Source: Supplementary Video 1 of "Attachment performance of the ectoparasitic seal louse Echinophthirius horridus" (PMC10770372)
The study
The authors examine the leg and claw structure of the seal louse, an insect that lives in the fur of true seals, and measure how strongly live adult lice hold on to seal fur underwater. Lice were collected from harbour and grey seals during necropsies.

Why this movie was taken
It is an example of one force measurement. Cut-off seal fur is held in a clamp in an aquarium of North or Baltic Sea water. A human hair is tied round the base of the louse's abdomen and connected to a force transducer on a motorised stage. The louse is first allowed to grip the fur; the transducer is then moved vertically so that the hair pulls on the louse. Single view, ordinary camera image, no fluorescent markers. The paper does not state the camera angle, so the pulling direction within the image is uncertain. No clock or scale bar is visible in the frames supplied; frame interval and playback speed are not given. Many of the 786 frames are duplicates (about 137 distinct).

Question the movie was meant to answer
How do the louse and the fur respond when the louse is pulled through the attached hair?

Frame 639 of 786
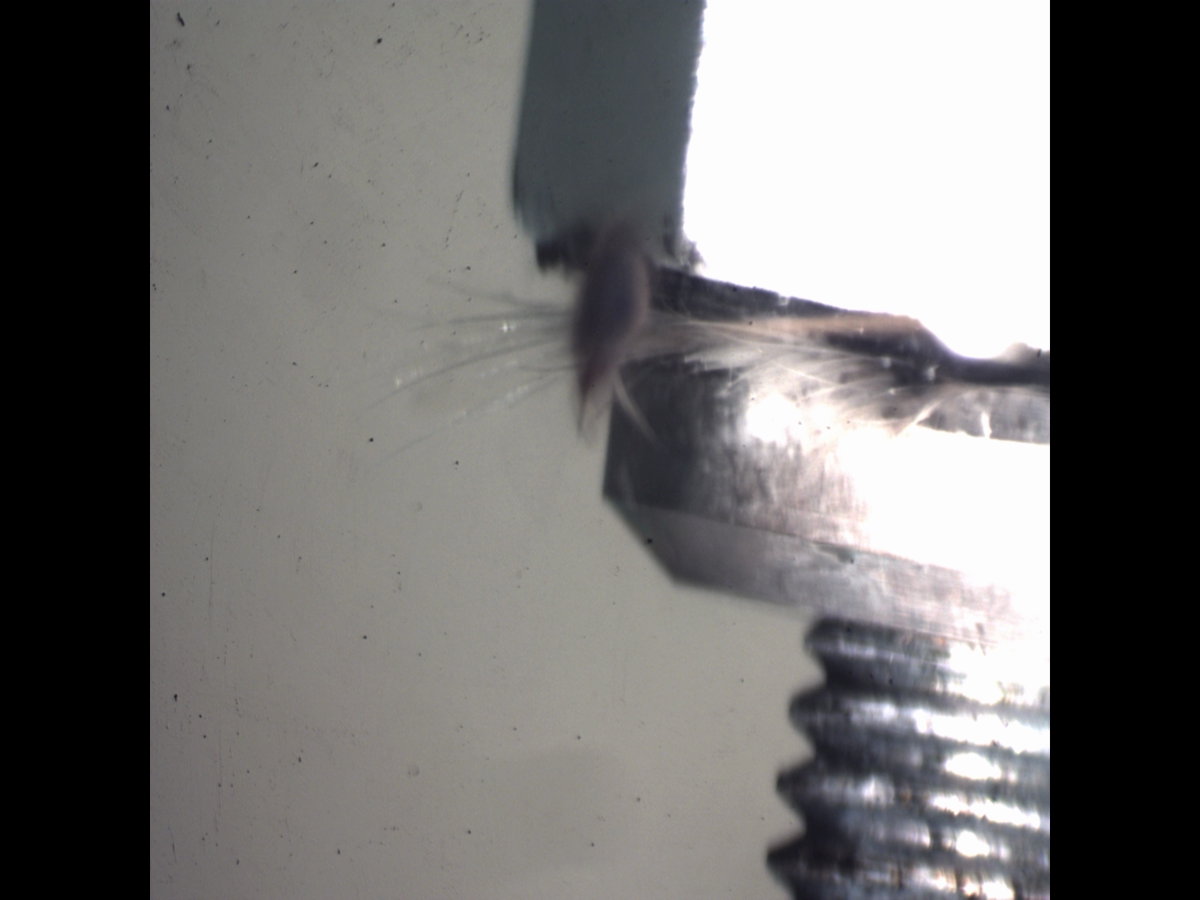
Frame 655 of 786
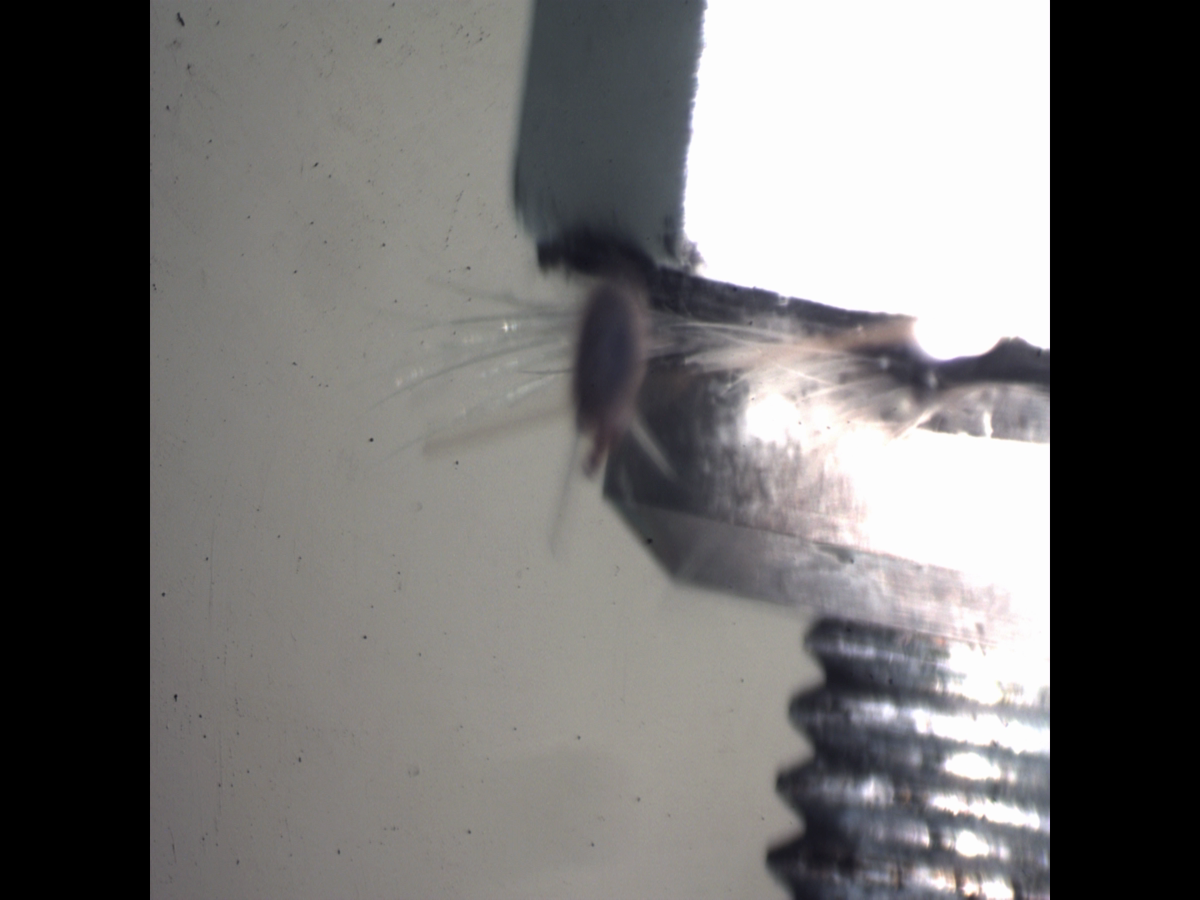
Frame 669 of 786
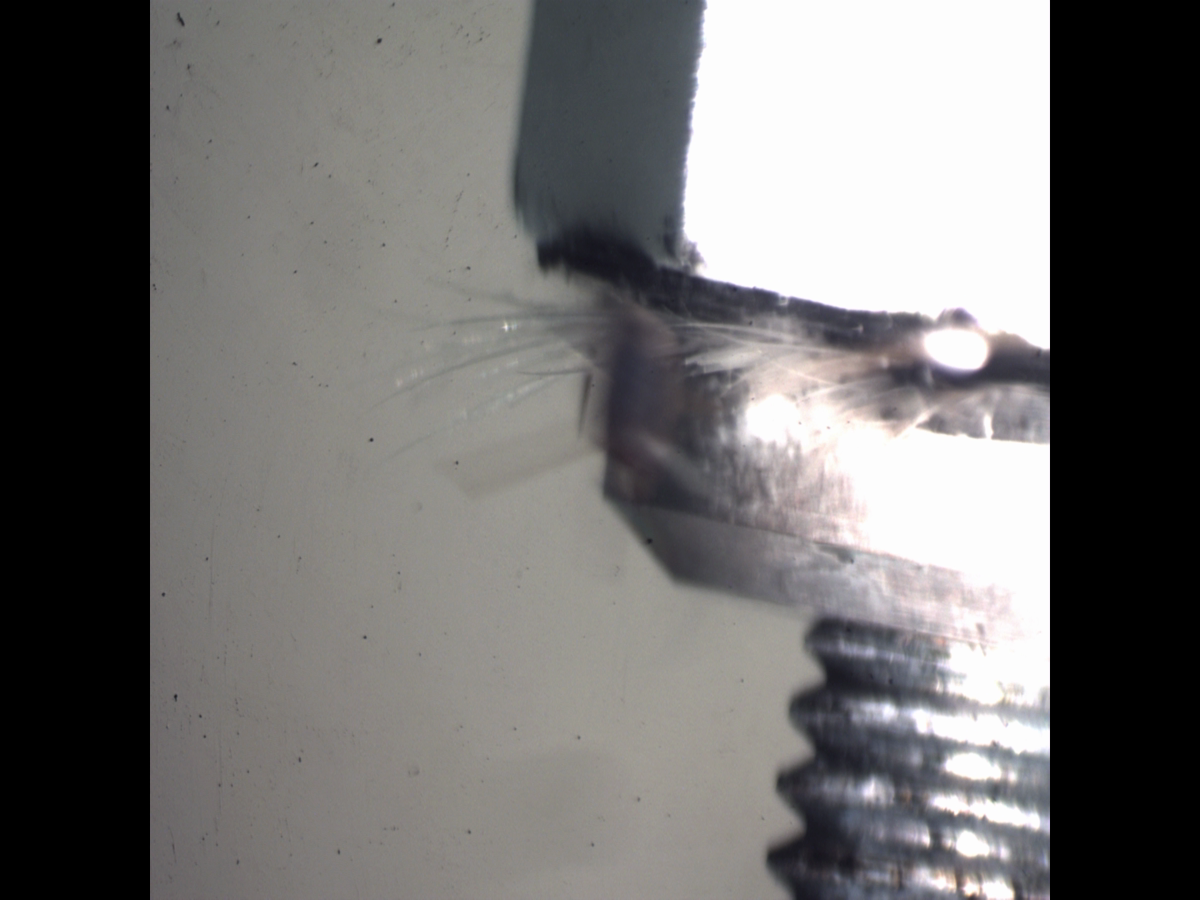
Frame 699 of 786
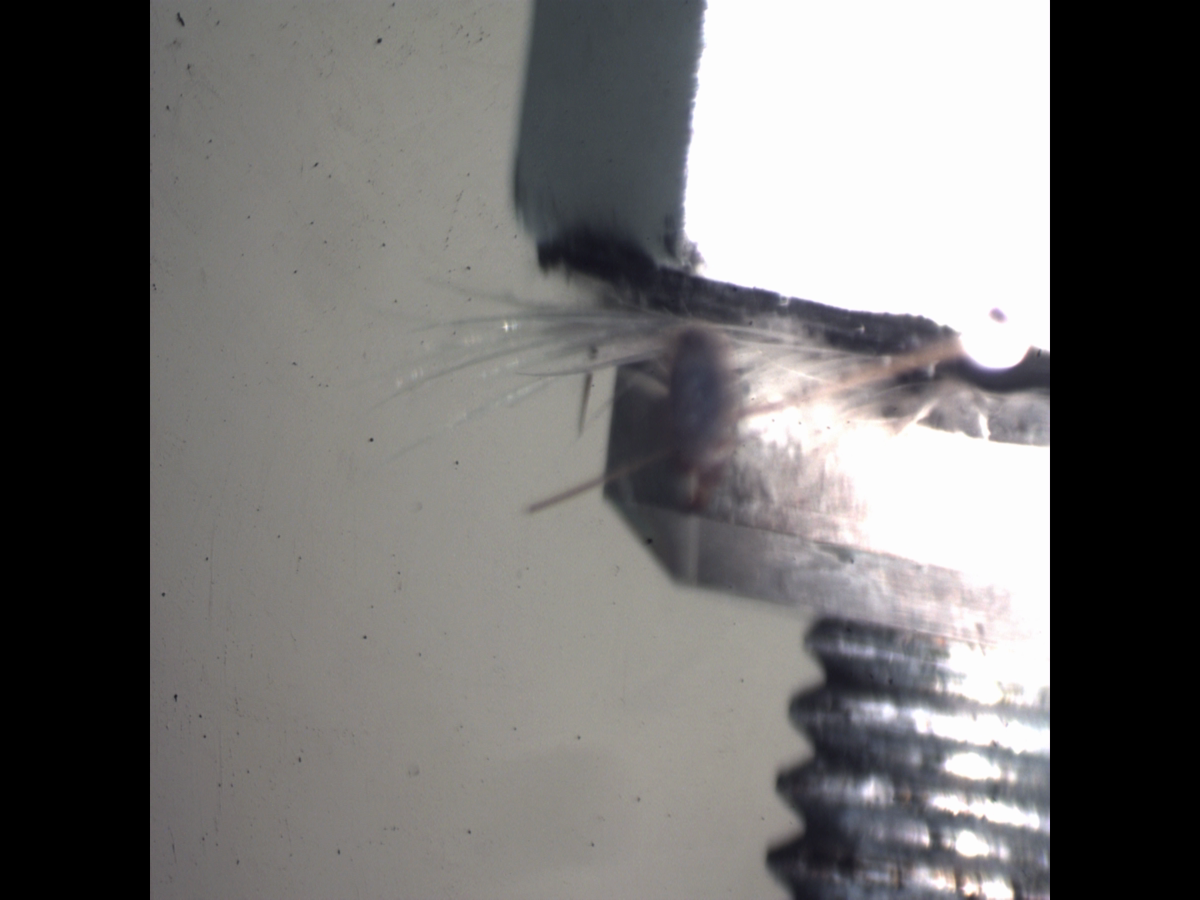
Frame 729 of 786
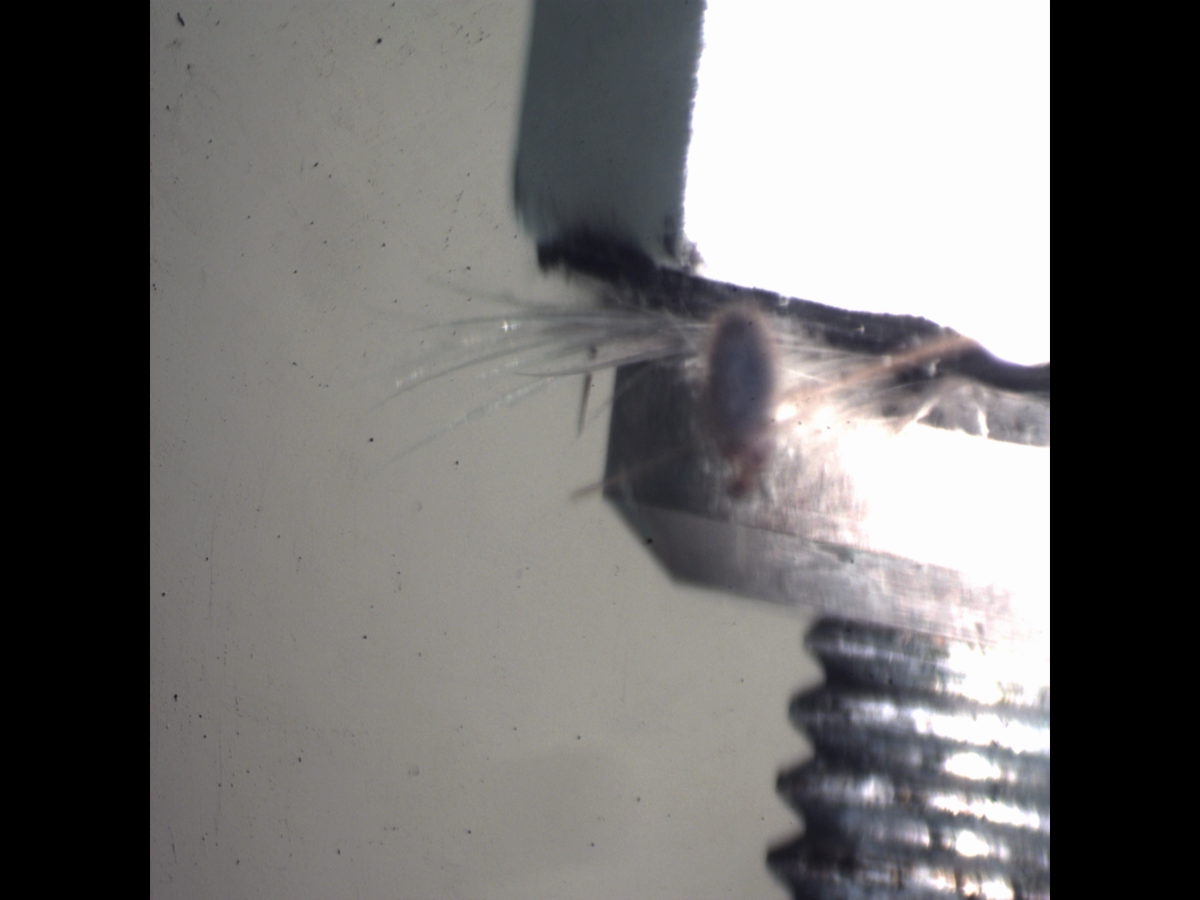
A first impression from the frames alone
Pale strands travel with the legs after release, as if hair were still clasped. Seen: at 639-655 one or two pale strands with apparently free outer ends project from the reddish leg end. One follows the body at 669, and a faint one hangs below the legs over the lower jaw at 699-740. Known: the claw is described as a muscle-tensioned clamp around a hair. Inference: some contacts may have failed by hair breakage or pull-out from the clamp rather than by claw opening. The measured force would then partly be a fur-strength or clamping limit, not the animal's own maximum. The strands are blurred and could be entangled hairs, legs or part of the tether.

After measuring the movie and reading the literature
Louse pulled off fur trails a pale hair
In the one pull-off filmed, at least one pale hair-like strand moves with the leg end of a seal louse after it is torn from a clump of cut seal fur, but the movie cannot show whether the hair broke, slid out of the holding clamp, was already loose, or is still rooted in the clump.

What is missing comes first. No claws were inspected after the pull, no hair ends or clamp were examined, and only one pull-off is filmed. The cause of what follows is therefore untested.

A seal louse tied to a human hair was pulled off a clump of cut seal fur. It lets go between frames 623 and 639, springs towards the fur tips and swings back. The first reader saw pale strands moving with the legs and asked whether hairs, rather than claws, had failed.

Separating the strands matters. The most conspicuous one, pointing left from 655 to 743, is the cut end of the tether. At 699 it lies within a degree of the taut tether and exactly on its extended line, and the tail is already there in frame 1.

Two other strands are different. One pale strand points down and right from the leg end at 639, 655 and 669. A second hangs below the legs: dark over open water at 655, bright over the metal jaw at 699 and 729, and swept by motion in three exposures between and before these. The same fits find nothing in six control frames. Being visible over water argues against a reflection; colour and length argue against legs. Seal hair is the best reading.

Several measurements count against a hair firmly held. The second strand shifts about 46 pixels relative to the body between 655 and 729, the first turns by 20 degrees, and the second is not found at 759 or 785, where the background is busier. Nor is it clear that the hair has left the clamp: fur tips already reach beyond the louse at the start. The second strand turns by only 11 degrees, against 38-56 expected for a straight hair pivoting on a near root; but a distant root predicts only 20, and depth and bending are unknown. The hair may also have been loose beforehand, since the fur was cut and short cut hairs lie on a louse in Video 2. Snapping a guard hair should need more than the typical 50 mN, by a rough estimate, so slip or pick-up is likelier than fracture.

The paper's text passages, five figures and readable supplements do not mention retained hairs. The nearest opened study argues that grip needs muscle tension and does not address forced pull-off in the passages read. What is left as new is one strand moving with one louse in one pull: a reason to check claws and clamp after each measurement, not evidence that the published forces are fur-limited.

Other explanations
1) Tether tail. Shown for A. Excluded for B and C: pale, and present in the same frames as A.

2) Reflection in the metal jaw. Could mimic C at 699 and 729, which lie over the bevel. Against: C is fitted over open water at 655 and swept there at 669. About 5%.

3) Legs. Against: legs are short, stout, red-brown and seen separately. B turning by 20 degrees would suit a leg. About 8%.

4) Hair still rooted in the clamp, tip hanging below the louse. For: hair tips reach past the louse in frame 1; C and B change position relative to the body. Against: a straight hair pivoting on a near root (x 700-720) should turn 53-56 degrees between 655 and 729, on a root at x 800 38 degrees, at x 900 20 degrees; C turns 11. Root position, depth and bending are unknown, so it stays open. About 35%.

5) Hair already loose before the pull. For: cut fur, and cut hairs on the louse in Video 2. About 25%.

6) Hair slipped from the clamp or broke in the pull (first reader). Possible, no direct evidence; the bundle cannot be counted. About 20%.

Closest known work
Nearest opened paper: PMC12749021, seal louse leg muscles by the follow-on study. Grip needs muscle tension; of about 150 lice only a small proportion stayed on hairs after death. Same: louse staying on or leaving a hair. Different: no forced pull, no hair failure in the passages read.

PMC10770372 (opened, source): same assay; concludes the clamp is released undamaged; no check of hairs after a pull found.

PMC10006029 (not opened, search result): beetle claws interlocking with plant trichomes in traction tests. PMC7190558 (not opened): pubic lice clutching hair shafts, no force test.

Left as new: only the sight of a pale strand moving with one louse after one forced pull. Its cause is not established.

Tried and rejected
Linear-blend test of frames 625-759: not clean frame blends, so swept bands are read as motion during exposure; 683/685 and 713/715 are compression steps. Counting hairs in the fur bundle before and after: they rearrange and blur. Following B past 669 and C past 743: failed. Strand 'D' (655, x about 690, y 545-585) and a faint blob lower down: too blurred to assign. Leg-end tracking by redness is unreliable at 639 and 669 and was not used there. Body-axis fit (92, 100, 86 degrees at 655, 699, 729) mixes abdomen with background, so the idea that C is aligned with the body is not relied on.

